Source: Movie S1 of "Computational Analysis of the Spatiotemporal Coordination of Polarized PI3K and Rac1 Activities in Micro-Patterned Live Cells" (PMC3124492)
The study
The authors confine mouse embryonic fibroblasts (MEFs) to fibronectin strips, so that a cell has one end joined to a neighbour (junction end) and one end without cell contact (free end). They add the growth factor PDGF and use image analysis to map signalling activity along the cell and compare it with movement of the cell edge.

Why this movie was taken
It is the representative single cell for the PI3K probe. Serum-starved cells get uniform PDGF-BB (50 ng/ml) at 0 min. One cell expresses PH-Akt-GFP, which binds PIP3, the product of active PI3K; its fluorescence is in pseudo-colour (cold = low, hot = high) over the grey DIC image. Other cells do not express the probe. Strips run horizontally; the paper aligns cells with the free end to the right. Single panel, 40x objective. Printed clock from -7.0 to 39.5 min, 47 frames, about 1 min apart on average. No scale bar in the frames shown.

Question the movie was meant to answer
How are the PI3K probe signal and the cell's free end distributed and moving before and after PDGF, and does either change?

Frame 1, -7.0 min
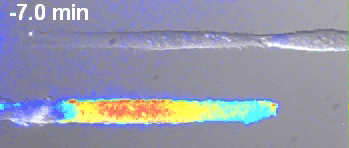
A fibroblast reads PDGF through receptor tyrosine kinases that recruit PI3K to the plasma membrane, where it converts PIP2 to PIP3. From work in other fibroblasts, PIP3 helps activate Rac, which drives actin assembly and protrusion, while phosphatases such as PTEN keep PIP3 low at rest. PH-Akt-GFP is a cytosolic protein that moves to membrane carrying PIP3, so local enrichment, rather than total brightness, reports PI3K output. Here the fibronectin strip forces the MEF into a narrow band with a junction end against a non-expressing neighbour and one free end. Uniform PDGF carries no directional cue, so any bias in PIP3 or protrusion must come from the cell's own asymmetry.

Seven minutes before PDGF, the serum-starved cell should have little receptor signalling. Its probe is strongest along the cell body and weaker toward the free end, which fits mostly cytosolic probe, because the thicker body holds more of it in the light path. The exception is a small enriched patch at one corner of the free tip, possibly basal PIP3 or a local ruffle; a single frame cannot separate these. The junction end shows no comparable broad enrichment, only a small bright spot at its margin. The free end is narrow and tapered, without a broad lamellipodium; its movement cannot yet be judged.

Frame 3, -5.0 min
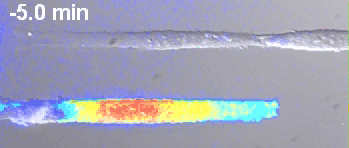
The starved fibroblast's free end is reshaping itself without advancing. The small probe-enriched patch at the tip's corner weakened over the first minute and had largely gone by the second, while the opposite side of the tip filled outward, turning the taper into a blunter front. The foremost edge stayed in almost the same place. This suits a short-lived ruffle or local burst of PIP3 that ends as phosphatases remove the lipid and the membrane flattens, with small protrusions shifting along the edge. A ruffle would also brighten the spot simply by folding membrane and cytoplasm, so PIP3 is not proven.

The spot at the junction margin faded too, so neither end sustains enrichment. The body remains brightest in much the same place, supporting the view that thickness and cytosolic probe dominate the resting pattern. The starved cell therefore shows small, transient edge activity, but no lasting PI3K bias or net protrusion so far.

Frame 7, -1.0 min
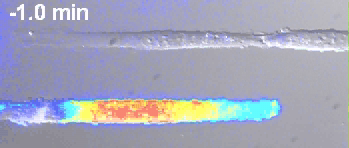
The starved fibroblast keeps remodelling its free end and makes only a slight net advance, so this remains baseline behaviour before PDGF. Small probe-enriched spots appear at one corner of the tip at -4 min, then along more of its edge by -2 min, while the blunt, uneven front becomes rounded. Local actin assembly probably fills in the margin and briefly raises the edge. Basal PIP3 could contribute, but folded membrane in a ruffle would give the same signal. Tip enrichment is therefore recurrent, shifting along the edge rather than simply disappearing, as the last note might suggest.

The strongest body signal spreads modestly toward the free end, while the region just behind the tip becomes more uniformly weak. This could reflect cytoplasm redistributing as the front thins, rather than PI3K activation. A small spot on the cell's lateral margin, present at -2 and -1 min, is probably a side ruffle. The junction end stays weak and still.

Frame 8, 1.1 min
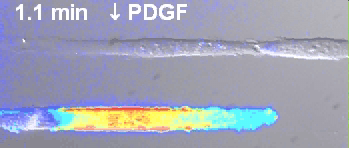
Within about a minute of PDGF, the fibroblast appears to move its PI3K probe from cytosol to plasma membrane. At -1 min PH-Akt-GFP was strongest inside the body; now that interior maximum is almost lost and enrichment runs along both lateral margins, nearly continuous on one side and patchier on the other. Focus sharpens at the same moment, and side membranes seen edge-on look brighter in sharp focus, so the margins alone are weak evidence. The interior loss is stronger: in another cell of this study the interior maximum also vanishes within about 2 min of PDGF and stays low after focus settles back.

The early response spans much of the body and reaches near the junction end, fitting receptors activated all along the cell by a uniform ligand. The free end has only small, weak spots, so it does not yet dominate. Relative to its neighbours, which all shifted with the stage, the tip has gained about a quarter of a cell width and narrowed to a rounded point as one corner drew in. That exceeds the whole baseline gain, so a small protrusive step accompanies the first probe change, although ongoing remodelling could also produce it.

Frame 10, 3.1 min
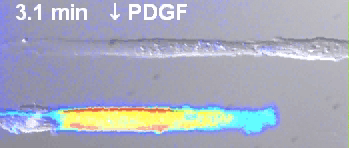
By 3 min the fibroblast keeps PH-Akt-GFP at its side membranes, so PI3K output is probably sustained rather than a brief pulse. The mottled interior maximum has gone by 2.1 min, while enrichment persists along much of one side and in patches on the other. This strengthens the case for cytosol-to-membrane translocation. Intermediate signal also spreads toward both ends, perhaps from PIP3 on the upper and lower membranes, although thickening or probe redistribution could contribute.

The free end is not yet favoured: its small enriched spots fade, and marginal enrichment retreats slightly toward the body. One tip corner extends to a point at 2.1 min, then becomes blunt as a side lobe and a narrower neck form behind it. The tip is remodelled with almost no net advance, so PIP3 still precedes any sustained protrusion. At the junction, the non-expressing neighbour raises a growing marginal fold, probably a ruffle, suggesting it may respond too.

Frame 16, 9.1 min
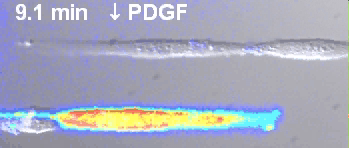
The fibroblast keeps its PI3K probe redistributed: the interior maximum lost from mid-body after PDGF does not return by 9.1 min, although the image slowly softens, which favours PIP3 still holding probe at the membrane. PH-Akt-GFP stays high along one side, while patches build up over the body near the junction end from 4.1 min and another cluster persists in the front part of the body from about 5 min. These patches could be PIP3 on the upper or lower membrane or in ruffles, but thickness, cytosolic probe or blur would look similar, so they are weaker evidence.

The tip has only one brief strong burst: enrichment starts at a corner, peaks at its point at 6.1 min and is gone a minute later, when the opposite corner fans out. Weak spots then appear at one corner and, by 9.1 min, at the other. The side lobe is absorbed and the front swings forward and back with little lasting gain, so protrusion still shifts between corners.

The junction end narrows from blunt to tapered, mainly after 6 min, as one corner draws in, probably by local contraction or loss of adhesion, while a thin probe-containing process still runs alongside the neighbour. The neighbour's marginal fold comes and goes.

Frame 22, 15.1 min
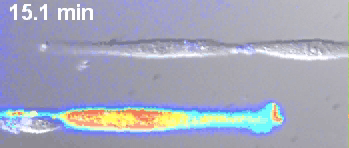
The fibroblast's free end now becomes a recurrent site of strong PI3K probe enrichment. Tip signal is patchy and weaker up to 12.1 min, reaches the level of the brightest body regions at the front by 13.1 min, moves to one corner at 14.1 min and lies on the opposite side at 15.1 min. Such strong signal in a narrow tip favours local PIP3, probably linked to Rac-driven actin assembly, although ruffle folding could still concentrate membrane and cytosol. The timing resembles fibroblasts on square fibronectin islands, where PDGF first causes ruffling at all edges and then confines protrusion to corners over 15 to 30 min [PMC3237434].

The tip spreads sideways into a fan with only a small net advance, so protrusion is still being redirected between corners. Behind it, the front of the body narrows and loses its enriched cluster by about 11 min, while signal rises near the junction end and, from 13 min, in mid-body. Cytoplasm moving rearward could explain both, but the image is at its softest here, so blur may add to it. The junction end draws in slightly, and small patches appear in the process beside the neighbour, so late enrichment is not exclusive to the free end.

On the other strip, a bright spot at the thin, contact-free end of a non-expressing cell moves inward, slightly faster toward the end, probably as that end retracts.

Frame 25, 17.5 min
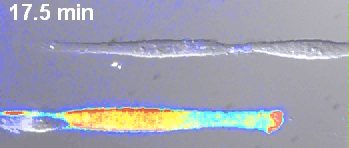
The fibroblast now holds PI3K probe enrichment at its free end from frame to frame, though without advancing. PH-Akt-GFP gathers from a thin, angled line into a compact spot as the fan collapses at 16.1 min, then forms a cap at the front by 17.1 min and spans most of the edge at 17.5 min as the tip re-flares. This fits PIP3 sustained at an actin-rich ruffle that folds and reopens, though piled-up membrane could add to it. High PIP3 is evidently not enough for net extension over these minutes.

The body's abrupt shift to an enriched side margin at 17.5 min, like the brighter patch in the process beside the neighbour, coincides with sharper focus and need not be new signalling. Refocusing can therefore create bright margins by itself, which leaves the loss of the interior maximum after PDGF, rather than the margins, as the better evidence for translocation. The tip enrichment preceded this change.

On the other strip, the bright spot keeps moving inward, but the sharper image shows a faint fringe of cell beyond it. That end may therefore be spreading thinly while its thicker part withdraws.

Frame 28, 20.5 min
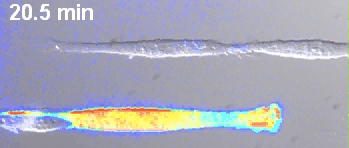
The fibroblast's free end stays active, but its enriched cap breaks up and partly moves back from the edge. At 18.5 min PH-Akt-GFP forms a curved band from the front to one corner, while the opposite side pushes out a weakly labelled lobe. The band has shrunk to that corner by 19.5 min, with a smaller spot across the tip. By 20.5 min strong signal runs as a streak behind the corner, a second streak stays at the front across the tip, and a thin, weak margin extends beyond the first. This suits a ruffle folding rearward as a new lamella spreads, though the streak could also be a newly formed fold. The weak margins are not proof of low PIP3, because thin lamellae hold little probe.

Signal builds behind the tip as the lobe draws in, probably from returning membrane and cytoplasm. Enrichment is thus persistent but mobile, and the front slips back slightly rather than gaining ground.

The junction end draws in by about a quarter of a cell width, so the cell shortens for now, probably by rear contraction or loss of adhesion. On the other strip, the bright spot moves inward more slowly, with the faint fringe still beyond it.

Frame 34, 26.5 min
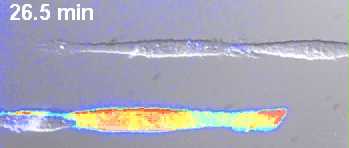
The fibroblast's free end now reaches farther than before, and its PI3K probe settles at the leading corner. The tip first compacts, with enriched patches merging by 22.5 min. Over the next minute one corner shoots forward by about a quarter of a cell width, then gives part of this back as the front becomes an oblique wedge. That corner is weakly labelled when it first extends; PH-Akt-GFP fills it by 24.5 min and remains there. PIP3 is probably reinforcing or stabilising a new protrusion, although ruffle thickening after extension would look the same. Either way, strong enrichment at this corner follows the step rather than precedes it.

The junction end draws in by about as much as the tip gains, and the neighbour moves up behind it, so contact persists and the cell shifts along the strip rather than lengthening. The process beside the neighbour loses part of its enriched patch. Signal also rises in the weak neck and returns to the body interior while focus is steady. That fits cytoplasm moving forward and some probe leaving the membrane, although a shorter, thicker cell would look similar.

On the other strip, the cell's thin end now extends its fringe outward, most clearly from 24.5 min, while its bright spot still creeps inward: renewed protrusion rather than simple retraction.

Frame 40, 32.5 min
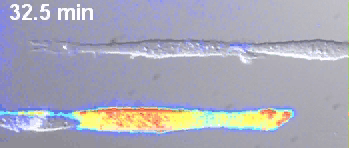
The fibroblast keeps the ground gained earlier and adds about a third of a cell width, more than it netted in the previous six minutes. Its leading corner first blunts, then the front steps forward between 27.5 and 28.5 min and creeps on slowly. PH-Akt-GFP is already strong across the tip before this step, and a weak rim then extends ahead of it. Enrichment therefore can precede extension, so the order seen in the previous step is not a general rule.

The probe soon breaks into patches as that corner bulges sideways at 29.5 min, becomes a knob, then returns to an oblique wedge with enrichment at its front and just behind. This fits local PIP3 in a front repeatedly folding and spreading, though membrane folds could produce the same patches.

The junction end draws in a little further until about 30.5 min and then stops, so further tip gain now lengthens the cell. The adjoining process loses much of its enrichment, making the bias toward the free end clearer. The mottled body interior persists and may be cytosolic probe.

The other strip's cell extends its fringe into finger-like ridges while its bright spot creeps inward, perhaps carried by retrograde flow.

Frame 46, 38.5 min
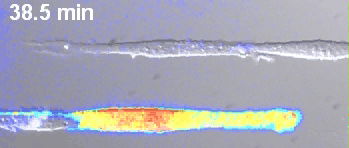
The fibroblast gains about another third of a cell width, but its free end becomes less strongly enriched than at 32.5 min. The leading corner sharpens into a point by 34.5 min, with PH-Akt-GFP concentrated mainly at its base. The front then blunts, re-extends and slips back before rounding forward at 38.5 min. Enrichment breaks into streaks, returns as a thin line at the edge at 37.5 min, then shrinks to a small spot behind a weak rim. This fits local PIP3 being repeatedly made and removed as lamellae spread and fold, though thin lamellae hold little probe.

The weak neck fills to an intermediate level by 36.5 min, probably as cytoplasm follows the advancing front. That reduces contrast along the cell without requiring lower PI3K activity. The main junction edge stays in place, so the gain at the free end now lengthens the cell.

At the other strip's cell contact, a fold opens into a translucent flap at 34.5 min and collapses. It is probably a ruffle that cannot adhere beyond the fibronectin; on square islands, PDGF-induced protrusions likewise rise and fold back over the cell where the surround is non-adhesive [PMC3237434].

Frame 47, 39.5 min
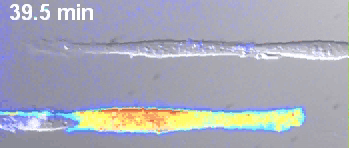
The fibroblast ends the movie still pushing its free end forward. The rounded front squares off and gains a little ground within a minute, while the side lobe behind it stays nearly in place. Extension is therefore at the front margin, probably from local actin assembly. PH-Akt-GFP shows only one tiny enriched spot at the tip, which stays put as the edge moves beyond it, while intermediate signal fills the new front. Strong PIP3 enrichment at the edge is thus not evident during this small step, although a thin margin would hold little probe.

The body remains brightest, probably partly through thickness. The main junction edge stays nearly in place, but one corner of it sends a thin, weakly labelled process back along the neighbour's side, so small protrusions are not confined to the free end. Over the whole movie, the free end goes from reshaping with little gain to intermittent net advance after PDGF, with recurrent, mobile probe enrichment, while the junction end draws in for about half an hour and then stops. One cell without a volume marker cannot show that PIP3 caused this.

At the other strip's cell contact, the fold collapses back against the cell side, fitting an unattached ruffle.

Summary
PDGF receptors recruit PI3K, which makes PIP3 in the plasma membrane. PH-Akt-GFP binds PIP3, and in other fibroblasts PIP3 promotes Rac-driven actin assembly. The strip gives this MEF one free end, while uniform PDGF supplies no direction.

From -7.0 to -1.0 min the starved cell reshaped its free end with transient tip spots and little net gain. By 1.1 min the interior probe maximum was almost lost and both sides of the body were enriched. Sharper focus helps explain the bright margins, but the mid-body interior stayed low for about ten minutes, fitting translocation. The tip made one small step at 1.1 min, then stalled. The free end became strongly enriched from about 13 min (15.1 min), and enrichment moved around the tip while the front fanned and folded almost in place. Extension resumed near 23 min and was greater between 26.5 and 39.5 min than between 1.1 and 26.5 min, even as tip enrichment weakened. Meanwhile the junction end drew in by about a cell width until about 30 min, with the neighbour following from about 20 min. The cell first shortened, then re-lengthened from its free end, and finished about as long as at 1.1 min: overall it shifted toward the free end.

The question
The movie answers it partly. Before PDGF, the probe is strongest in the body and the free end has only brief spots (-7.0 min). Afterward, the interior maximum disappears (1.1, 3.1 min) and later partly returns (26.5 min), while the free end gains recurrent, mobile enrichment (15.1, 26.5 min) that is down to a tiny spot by 39.5 min. Edge movement changes from reshaping to intermittent net advance, clearest when 1.1, 26.5 and 39.5 min are compared, for a total gain of a little over one cell width. Both therefore change, but sustained advance lags the first probe response by many minutes. In another cell of this study, a PI3K inhibitor removed tip enrichment, restored the interior maximum and drew the tip back, which supports the probe reading and a need for PI3K. In this cell, without a volume marker or an untreated control, thickness, ruffles, focus and spontaneous behaviour remain alternatives. One cell cannot establish that PIP3 drives protrusion.

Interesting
1. Tip enrichment and advance are loosely coupled. Enrichment is strong with little gain from 15.1 to 20.5 min, yet the front gains about half a cell width between 32.5 and 39.5 min as its tip signal fades. PIP3 may promote ruffling, with adhesion limiting extension; fibroblasts on fibronectin islands also fold back protrusions where the surround is non-adhesive [PMC3237434]. Confidence is moderate for the mismatch and low for the cause. Test with a membrane or volume marker, a Rac sensor, an adhesion marker and acute PI3K inhibition.

2. The process beside the junction neighbour carries enriched patches (15.1, 26.5 min) that later weaken (39.5 min), while the body's junction end withdraws and the neighbour moves up behind it. Contact may not fully silence PI3K, or the process may simply thicken there. Confidence is low for the cause. Test by imaging a membrane-targeted control alongside the probe and disrupting cadherin contacts.

3. A non-expressing cell on the other strip moves a bright spot inward at its contact-free end (15.1 min), where a faint fringe is visible by 17.5 min and extends outward later (26.5, 32.5 min). Its own free end may switch from retracting to protruding. The outward growth is clear, but its start is hidden by soft focus and its link to PDGF is uncertain. Test with vehicle controls, many cells, and RhoA and Rac sensors.

